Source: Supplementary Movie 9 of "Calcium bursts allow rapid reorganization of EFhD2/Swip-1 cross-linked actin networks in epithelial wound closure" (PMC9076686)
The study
The authors examine how the actin-binding, EF-hand protein Swip-1 (EFhD2 in mammals) and calcium affect actin, using Drosophila macrophages and pupal epidermis, mouse melanoma cells, and purified proteins.

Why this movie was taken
It is a cell-free test of a purified Drosophila Swip-1 mutant, D82A/D118A, in which the first aspartate of each of the two calcium-binding EF-loops is replaced by alanine. Rabbit muscle actin monomers (10% labelled with ATTO488, shown in white) polymerise in a coated flow chamber and are filmed by TIRF microscopy, which shows filaments near the glass; Swip-1 itself is not labelled. Two separate reactions are side by side, both with 0.1 µM mutant: left, 0.75 µM actin without calcium (EGTA buffer); right, 1.5 µM actin with 1 mM calcium. More actin is used with calcium because assembly is slower there. The printed clock (min:sec) runs from 00:00 to 19:21, about 9 s between movie frames. Scale bar 15 µm.

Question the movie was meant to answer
How do growing actin filaments arrange themselves and interact with this mutant present, and does this differ with and without calcium?

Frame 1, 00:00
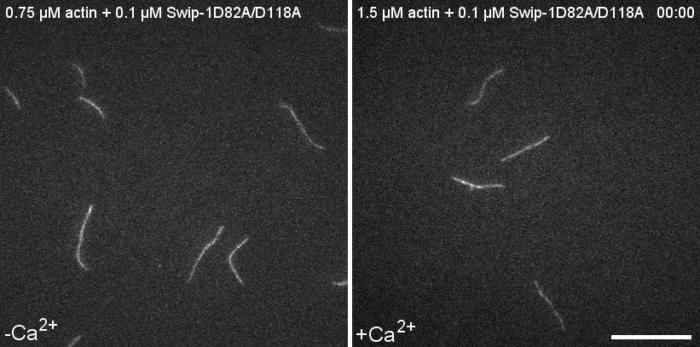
Purified actin monomers are assembling into filaments that lengthen mainly at their fast-growing barbed ends. Swip-1 is known from other work to bind filaments and form dimers, so one dimer could link two filaments. Calcium binding to its two EF-loops could tune this activity. In D82A/D118A each loop lacks an aspartate that normally helps hold calcium, so calcium binding should be strongly impaired. If the mutant still crosslinks, filaments that grow into each other should stick, align and thicken into bundles; if not, they should cross and slide past freely. Comparing EGTA with calcium tests whether the outcome still depends on the ion, although calcium also slows actin assembly itself.

At this point both reactions are sparse, with roughly ten filaments without calcium and four with it, despite twice the actin there. Many already span about 5 to 10 µm; at typical growth rates that takes minutes, so polymerisation probably began before the clock did. The filaments are separate, thin and gently bent, as expected of semiflexible single filaments with few contacts. Even the close neighbours in the close-up are not aligned side by side. One calcium filament has brighter stretches, possibly a short overlap, but bundling cannot yet be judged.

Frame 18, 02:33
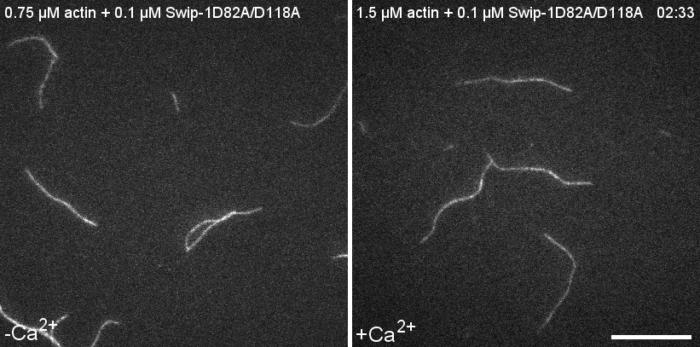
The mutant-containing reactions are making lasting filament contacts, both with and without calcium. Without calcium, the two close neighbours had joined near both ends by 00:18, enclosing an open loop. From about 02:06 one side closed up, so by 02:33 they share a brighter segment with a smaller loop behind it. That resembles zippering, in which each crosslink holds neighbouring stretches close enough for the next. A second pair met at about 01:00 and stayed joined at an angle.

With calcium, two filaments joined near their ends by 00:09. Their arms swing and lengthen, yet the junction persists like a flexible hinge and has not zippered. Free calcium filaments roughly doubled from 10 to 20 µm, about 70 nm/s, so elongation continues.

Freely sliding filaments should have separated, so D82A/D118A dimers probably crosslink them in both conditions. In the same study's actin-only reactions, filaments that meet part again or keep sliding across each other, and no crosslinked arrays are reported, so crowding alone is an unlikely cause. These few contacts cannot show a calcium difference.

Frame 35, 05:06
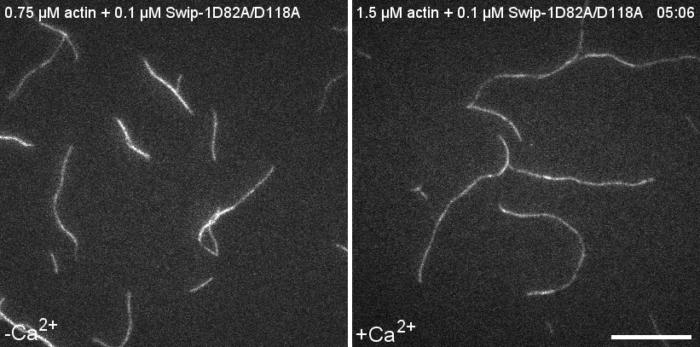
The mutant zips filaments together clearly in the calcium-free reaction. Two short filaments, separate at 03:00, were joined tip to tip as a V by 03:18. By 03:54 they were linked at both ends around a narrow gap. The gap was still open at 04:30 but shut by 04:39, leaving one kinked bundle about twice as bright along its length as either arm had been, as expected of two filaments side by side. This supports the earlier zippering idea: the first link holds the tips while thermal motion swings the rods together, and then more crosslinks probably pull the remaining gap shut. The older pair still keeps an open loop, perhaps because its longer, bent arms resist alignment.

With calcium, attachment also persists. By 04:12 the upper filament had joined a newly arrived one and a short one, and all stayed connected while lengthening. The original hinge holds as one tip grows past it, from a stub to several micrometres.

These calcium contacts remain mostly angled rather than zipped. That could reflect weaker crosslinking, but also longer filaments, unfavourable meeting angles, or half as much mutant per actin, so a calcium effect is unproven.

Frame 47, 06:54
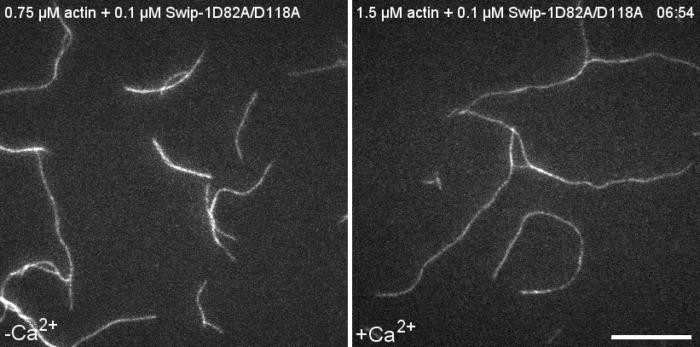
The mutant is now joining separate pairs into larger assemblies in both reactions. Without calcium, a long single filament is caught by the end of a thicker bundle at 05:42, and its other end meets a looped filament pair by 06:36. Both contacts hold, so it bridges the two. A bundle's protruding side arm folds back by 06:18, enclosing a small gap. The zipped V stays bright along its length while extending from about 9 to 12 µm, as expected if growing filaments remain crosslinked.

The oldest loop instead opens into a fork by 06:36, while its middle stays bundled. An isolated end contact can therefore let go, probably because few dimers hold it, whereas many along a shared length resist separation.

With calcium, the stub from the hinge captures the short filament tied to the upper one by 05:15, linking the two groups. The short filament's tip grows onward past this contact and meets the lower arm by 06:27, closing a triangle. A brighter stretch beside this contact at 06:54 may be an early overlap, but most of this network remains single filaments joined at angles.

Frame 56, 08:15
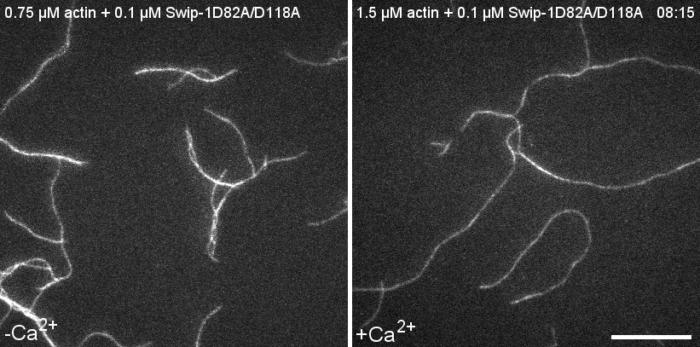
The mutant now zips filaments together with calcium too. The angled pair of arms in the calcium network narrows by 07:48, and by 08:06 they meet at the edge of the neighbouring triangle, leaving one protruding strand of about 11 µm. That matches the length of the former arms, and the strand is brighter along its length than either arm was, so it probably contains both filaments. The stretch below the triangle is now about twice as bright as the same filament farther out, supporting the earlier suspected overlap. My earlier reading of calcium contacts as mostly angled was therefore partly a matter of time. The network's long lower arm also reaches a separate filament at about 07:48 and stays attached, starting a multi-arm junction.

Without calcium, three structures merge. The kinked bundle attaches to the fork by 07:12, a free filament docks onto another fork arm by 07:21, and the bundle tip reaches that arm by 07:48, closing a triangle. The fork's splayed tails also draw together, so lost contacts can re-form. A filament appears on the bridge by 07:39 and seems to lengthen too fast for polymerisation, so it probably settled from solution.

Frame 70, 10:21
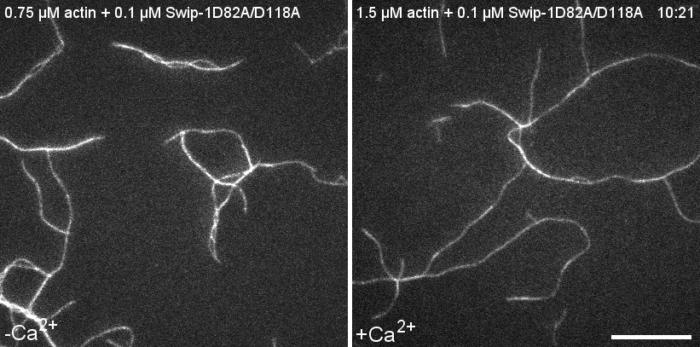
The mutant keeps turning growing filament ends into new links, and the calcium network is now gaining members quickly. With calcium, one end of the hairpin-shaped filament elongates toward its long neighbour, joins it by 09:36, then runs alongside it to a multi-arm junction by 10:03, making a brighter shared stretch. A short side arm on the large loop lies down against its strand by about 10:03, again like zippering. Two more filaments attach to the network by 10:21. One first appears already several micrometres long, so it probably settled from solution.

Without calcium, the free end of the filament that had docked on the fork bends over and meets the bundle tip by 08:42, closing a loop. The junction holds while a filament end grows past it. Another fork arm captures a neighbour by about 10:03. The separate bundle's side arm folds back by 08:33, and the bundle lengthens from roughly 20 to 25 µm with small gaps still open, suggesting discontinuous crosslinks.

Crosslinking thus continues in both conditions, although unequal actin prevents comparing its strength.

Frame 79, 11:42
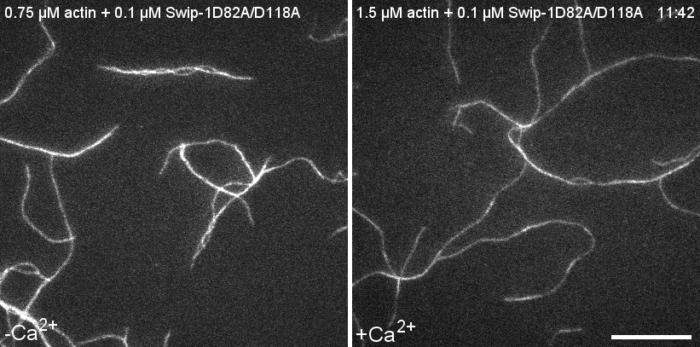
The mutant keeps consolidating contacts it has already made, and in the calcium-free bundle this now looks like a dynamic balance of peeling and re-zipping. A side strand lifts off this bundle by 11:06 and lies back against it by 11:42, while the open gaps narrow and the bundle lengthens from about 25 to 29 µm. Probably few dimers hold such a strand end, so it can escape, but neighbouring links keep it close enough to rebind. In the looped network, a spur lengthens and another filament end comes to protrude past a junction, which still holds: the crosslinks do not block elongation.

With calcium, the network's upper arm bends and captures a separate short, angled fragment by 10:48, and keeps it. Lower down, the fork between two long strands moves about 3 µm along them by 11:42, making a longer shared stretch, which fits zippering. A short filament first appears inside the large loop at 11:15, probably settling from solution; one seen beside the loop's strand at 11:42 may be the same.

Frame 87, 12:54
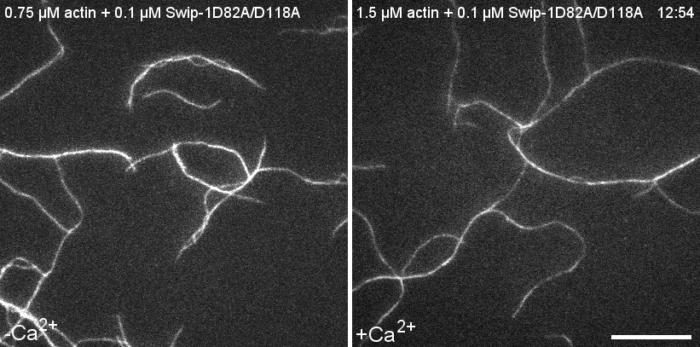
The mutant zips filaments together rapidly with calcium. The fork between the two long strands runs about 12 µm along them by 12:09, leaving one shared strand nearly twice as bright as either strand alone, then almost stops. Such a burst is too fast for elongation, so the already aligned strands were probably captured by successive crosslinks until bending in the free arm resisted further closure. At the multi-arm junction, a growing side arm bends over and joins this strand by 12:45, closing a loop. The short filament beside the large loop merges into its strand by about 12:09, and a long upper filament reaches the bent arm's tip by 12:45.

Without calcium, the long bundle's tip meets the looped network's spur by 12:27, linking two assemblies. The contact holds while both ends come to protrude past it. A filament that landed from solution touches the separate bundle's bent tip with one end at 12:36, is barely in contact at 12:45 and is apart at 12:54, so not every encounter sticks. Strands splay from that bundle and re-close, again suggesting reversible links.

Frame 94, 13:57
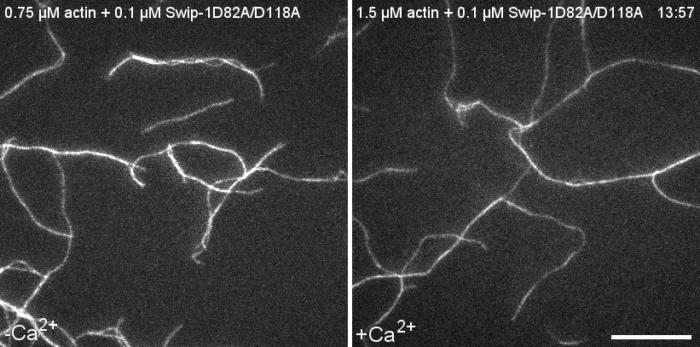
The mutant-held contacts keep maturing in both reactions while filament growth continues. Without calcium, a strand peels off the separate bundle near one end by 13:03, and by 13:30 it has closed back into a brighter, persistent stretch, again suggesting reversible links. The contact between the long bundle and the spur also holds. Its crossed ends form a thick hook by 13:30, probably partly overlapped, although another tip is visibly splayed again by 13:57. The filament that landed from solution lengthens slightly but stays free, bending and straightening within a few micrometres of both structures. Proximity alone therefore does not cause capture.

With calcium, the filament that closed the lower loop extends from almost no overhang to about 4–5 µm past its junction, which persists. Elongation probably drives this, perhaps with some slippage. Beside the large loop, a stub and a longer arm become one curved arm by 13:30, perhaps by zippering. The earlier burst does not resume: that fork advances only about 2 µm.

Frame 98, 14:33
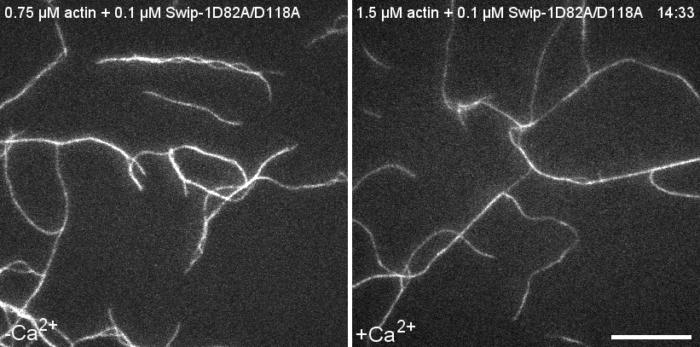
The crosslinked assemblies mostly hold their connections over these 36 seconds while filaments keep growing and bending between them. Without calcium, the contact between the long bundle and the looped network survives continual swinging of its crossed ends. The thinner end now extends about 4 µm beyond the contact, up from about 2.5 µm, and a spur on the loop lengthens by roughly 1 µm, so these links still permit elongation. The two crossed ends open and narrow without staying zipped, so the "partly overlapped" hook I described earlier was probably a transient alignment. A free tail curls back toward a neighbouring strand at 14:33, but capture is uncertain. The nearby unattached filament flexes and turns without binding, whereas the separate bundle straightens as a unit despite its internal gaps.

With calcium, the main junctions also persist, and the lower loop's overhang grows by perhaps 2 µm. Its neighbouring free arm bends strongly but remains anchored. The mutant thus sustains flexible, probably dimer-mediated links in both conditions, without a clear calcium difference here.

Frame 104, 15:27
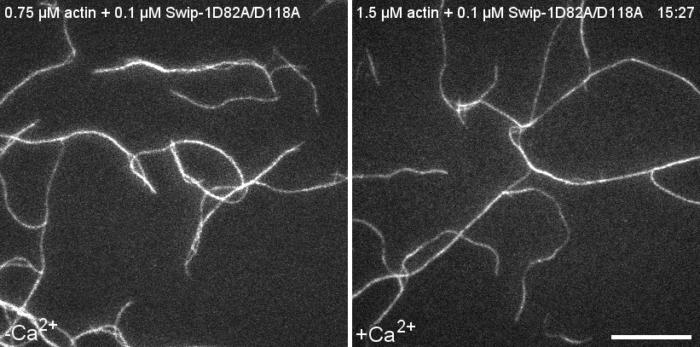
The mutant captures new filaments in the calcium-free reaction, including one that had resisted it. The filament that had drifted beside the separate bundle touches the bundle's other, bent tip by 15:09 and stays attached by that end through 15:27, still flexing elsewhere. Its touch on the opposite tip around 12:36 had not held, so meeting end to tip is not sufficient; capture probably also depends on orientation or on a dimer being in place. A second filament, coming from beyond the bundle, seems to join just above that tip at about 15:00.

The crossed ends swing wide at 14:51, then meet at their tips by 15:00 and stay joined around a narrow gap, so the alignment I called transient has now become lasting. From the tip back, several micrometres already lie together by 15:27. The spur below the loop folds onto its neighbouring strand by 14:42, leaving only a small gap.

With calcium, the main junctions hold. One strand end lifts away from the upper junction region by 14:51 and reaches about 7 µm by 15:27; that is faster than free filaments grew early on and suggests peeling. Crosslinking thus remains reversible in detail but durable overall.

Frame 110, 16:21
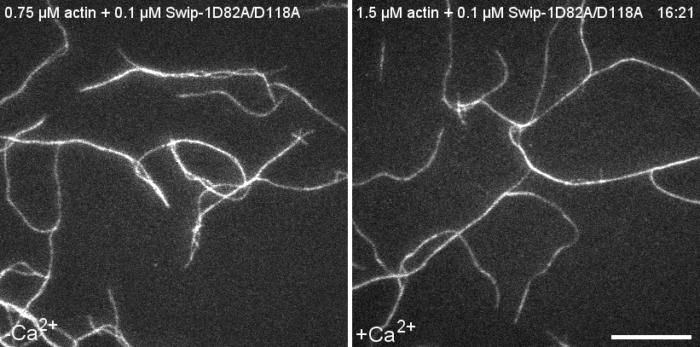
Without calcium, the mutant zips the two crossed ends further, but not completely. A thin strand splays near the tip at 15:54 and 16:03, then from 16:12 the outer 5 µm or so forms one bright, straighter rod. Next to the original crossing a gap of about 2.5 µm stays open at 16:21. This supports the stepwise picture: a tip link holds the strands and neighbouring dimers probably fill in toward the crossing, where the two strands diverge too widely to be bridged. Links also still release, as a side strand of about 4 µm springs off the separate bundle's kink by 15:36 and stays off. Both recently captured filaments remain at the bundle's bent tip, while a small cross at the loop's long arm from 16:03 suggests another contact.

With calcium, the main junctions barely change, and growth dominates. The lower loop's overhang and the upper peeled strand each gain roughly 4 µm, similar to the rate of free filaments early on, so the links do not appear to slow elongation. The overhang and its neighbouring arm approach within about 4 µm without joining, so further crosslinking awaits an actual encounter.

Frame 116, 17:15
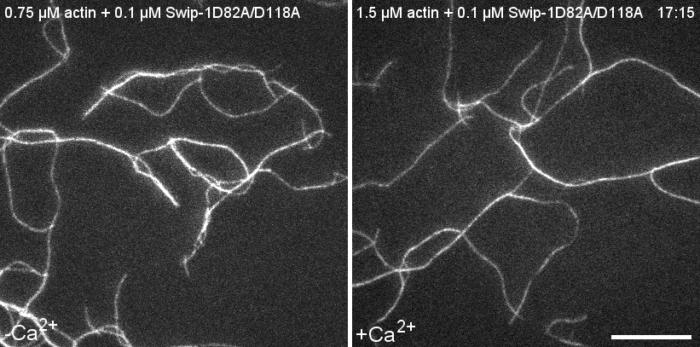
In both reactions the mutant is now closing loops and joining separate assemblies, because growing, flexing ends finally meet. Without calcium, a filament settles from solution at 16:30, is attached to the separate bundle by 16:39, and by about 16:48 meets the free end of the filament captured earlier. Their joint then swings up onto the bundle by 17:15, leaving two loops. The bundle's other captured filament reaches the looped network's long arm by 16:39 and stays there, bridging the two structures. The side strand I said stayed off has lain back by 16:48, so that release was temporary too. Another overhang bends onto a neighbouring junction by 17:15.

With calcium, the overhang and neighbouring arm meet by 16:57 and hold, as expected if only an encounter was missing. A free filament touches the multi-arm cluster by about 16:48 and then straightens, probably under slight tension between its anchored ends. Another forms a small loop beside the upper junction. Lasting capture in both reactions fits crosslinking that needs little calcium binding, though the unequal actin still prevents comparing its strength.

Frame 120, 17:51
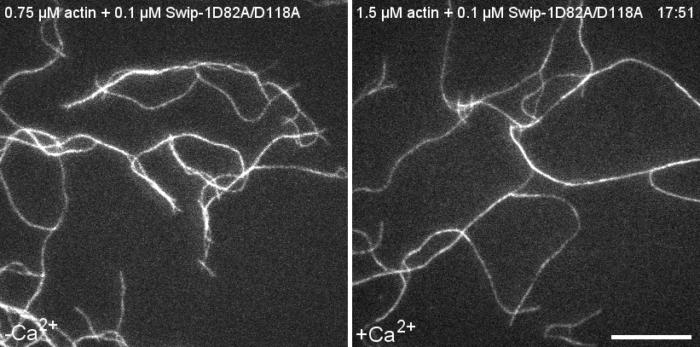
The mutant keeps joining separate strands, and with calcium two more loops now close. The arm rising from the multi-arm cluster swings onto a neighbouring strand by 17:33 and stays linked through 17:51. The arm of the small loop meets the upper junction at about the same time and also holds. At the tip of the lower loop, the recent junction persists while one end comes to protrude about 4 µm, perhaps by growth plus slippage.

Without calcium, a bright strand reaches the narrow loop by 17:33, crosses it by 17:42 and lies along the main strand by 17:51, enclosing a new gap. Its apparent 8 µm advance in 9 s is far too fast for polymerisation. It probably swung into alignment and was captured at several points, although a strand peeling off the main one could look similar. The older bundle's loops flex but persist, and small ends still splay, consistent with links that are individually reversible but collectively stable.

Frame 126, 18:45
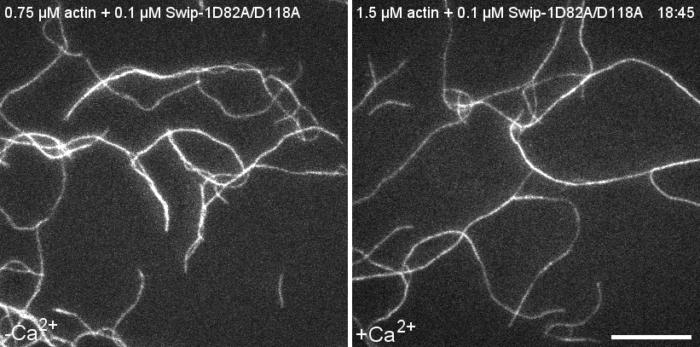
Without calcium, the mutant links another pair of assemblies. A strand projecting from the separate bundle's junction reaches the looped strand above it by about 18:27 and stays attached through 18:45. Ends also consolidate: the rod zipped earlier has a splayed tip until 18:00, then remains closed while lengthening by roughly 2 µm, and the neighbouring bundle's forked tip narrows into one strand by 18:45. The narrow loop's strand keeps its contact with the main strand, or stays within a fraction of a micrometre of it, while the gap between them flexes; by 18:27 its end crosses the main strand and protrudes beyond, so this link too lets an end extend past it. A filament of about 6 µm appears at 18:27 and stays free, probably settled from solution.

With calcium, the lower loop's overhang grows from about 4–5 to 8–9 µm past its lasting junction, near the early free-filament rate. The small loop beside the upper junction narrows, while the arm below the multi-arm cluster straightens but stays anchored. The overhang comes close to a free curved filament without clear capture. Durable links persist in both reactions, with no new evidence for calcium dependence.

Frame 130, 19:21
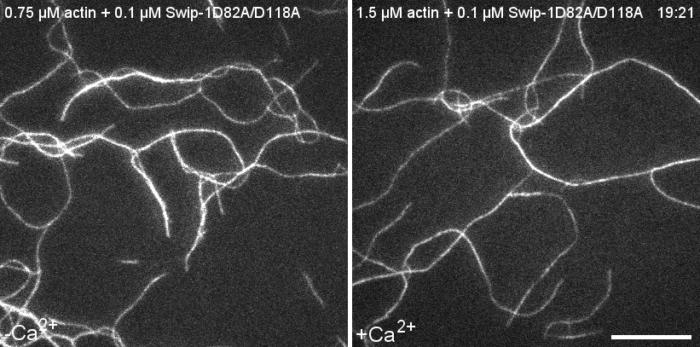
The mutant-held networks end the movie still flexing, growing and gaining links. With calcium, a free filament beside the multi-arm cluster touches it by 18:54 and stays attached through 19:21, despite the bending of neighbouring arms. Its far end also meets a small V-shaped pair, whose short arm is no longer separate at 19:21; zipping is possible, but one frame cannot show it. The lower loop's overhang swings away from the nearby curved filament, so that near miss was not a capture.

Without calcium, the main junctions hold while the upper bundle's free end bends and straightens and small gaps along it reopen. The zipped rod gains about 1 µm but keeps its small open gap beside the crossing, and the unattached short filament keeps turning freely.

Overall, impaired calcium binding leaves a Swip-1 that apparently makes durable, dynamic crosslinks in both buffers. Wild-type Swip-1 is reported to crosslink stably without calcium but only transiently with it (PMC10070769), so the lasting calcium links seen here fit a mutant that has lost that control, although unequal actin prevents comparing strength between the two reactions.

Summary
Actin filaments elongate from monomers, bend thermally and meet. Swip-1 D82A/D118A, probably acting as a dimer, then appears to link them. Isolated links behave as hinges; where strands align, successive links can zip them into brighter bundles.

At 00:00 both reactions held sparse, separate filaments. Lasting contacts formed in both by 00:18. Without calcium, a linked pair closed by 04:39 into one bundle about twice as bright as a single arm, and several structures merged by 08:15. With calcium, angled contacts came first; arms narrowed together around 07:48–08:06, and a fork closed by about 12 µm by 12:09, far too fast for growth, leaving a strand nearly twice as bright as either partner.

Strands sometimes peeled and rejoined, as in the calcium-free bundle at 11:06–11:42, so individual links seem reversible while assemblies endure. The crossed ends without calcium closed into a rod by 16:12, except for a small gap beside the crossing that never shut. With calcium, two growing arms met by 16:57 and held. At 19:21 both reactions contained connected, looped networks that still flexed and had continued to gain links.

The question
Growing filaments meet, stick, partly zip and build loose networks of loops, hinges and thin bundles, with and without calcium. The frames at 08:15, 13:57 and 19:21 show this against the separate filaments at 00:00; 16:21 shows the mostly zipped calcium-free rod.

The movie clearly shows persistent association in both buffers, consistent with mutant crosslinking that does not require normal calcium binding. In the study's actin-only movies, filaments meet but part or slide across each other, and no crosslinked arrays are reported, so crowding or sticking alone is unlikely. For wild-type Swip-1, stable links without calcium and transient ones with it are reported (PMC10070769); at the same 0.1 µM the study calls its calcium links rare. Against that, durable mutant links in calcium fit a loss of calcium control. The answer is still partial: these are single fields from separate runs, the companion movies last only 5 minutes, a crossing cluster also persists in the wild-type calcium field, and twofold different actin at equal mutant prevents comparing strength between the two buffers, although calcium-free structures look more bundled.

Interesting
1. Ends grow past persistent junctions. One calcium overhang lengthened from about 4.6 to 15.6 µm between 13:57 and 16:21, about 76 nm/s, against about 72 nm/s for a free filament in the first minutes. Side-binding links may leave ends free to elongate. Fairly sure, though slippage could contribute; track fiducial marks on filaments in two colours.

2. Zipping comes in bursts and stalls, leaving gaps, as in the calcium fork (12:09, then only about 2 µm more by 13:57) and the rod's unclosed gap. Binding energy may compete with filament bending, or unfavourable polarity may limit closure. The stalling is fairly certain, its cause is not. The zipping itself is notable, because the study reports that wild-type Swip-1 forms crosslinked networks and no bundles; vary mutant concentration, image labelled protein of both kinds and mark filament polarity.

3. Contact does not guarantee capture. A calcium-free filament touched one tip of a bundle with its end at 12:36 and came away by 12:54, stayed free beside it at 13:57, then attached to the other tip by 15:09. Capture may need a suitable orientation or a dimer already bound. This is tentative, from few events and a projected view; score many encounters by angle and labelled-mutant occupancy, with and without mutant.

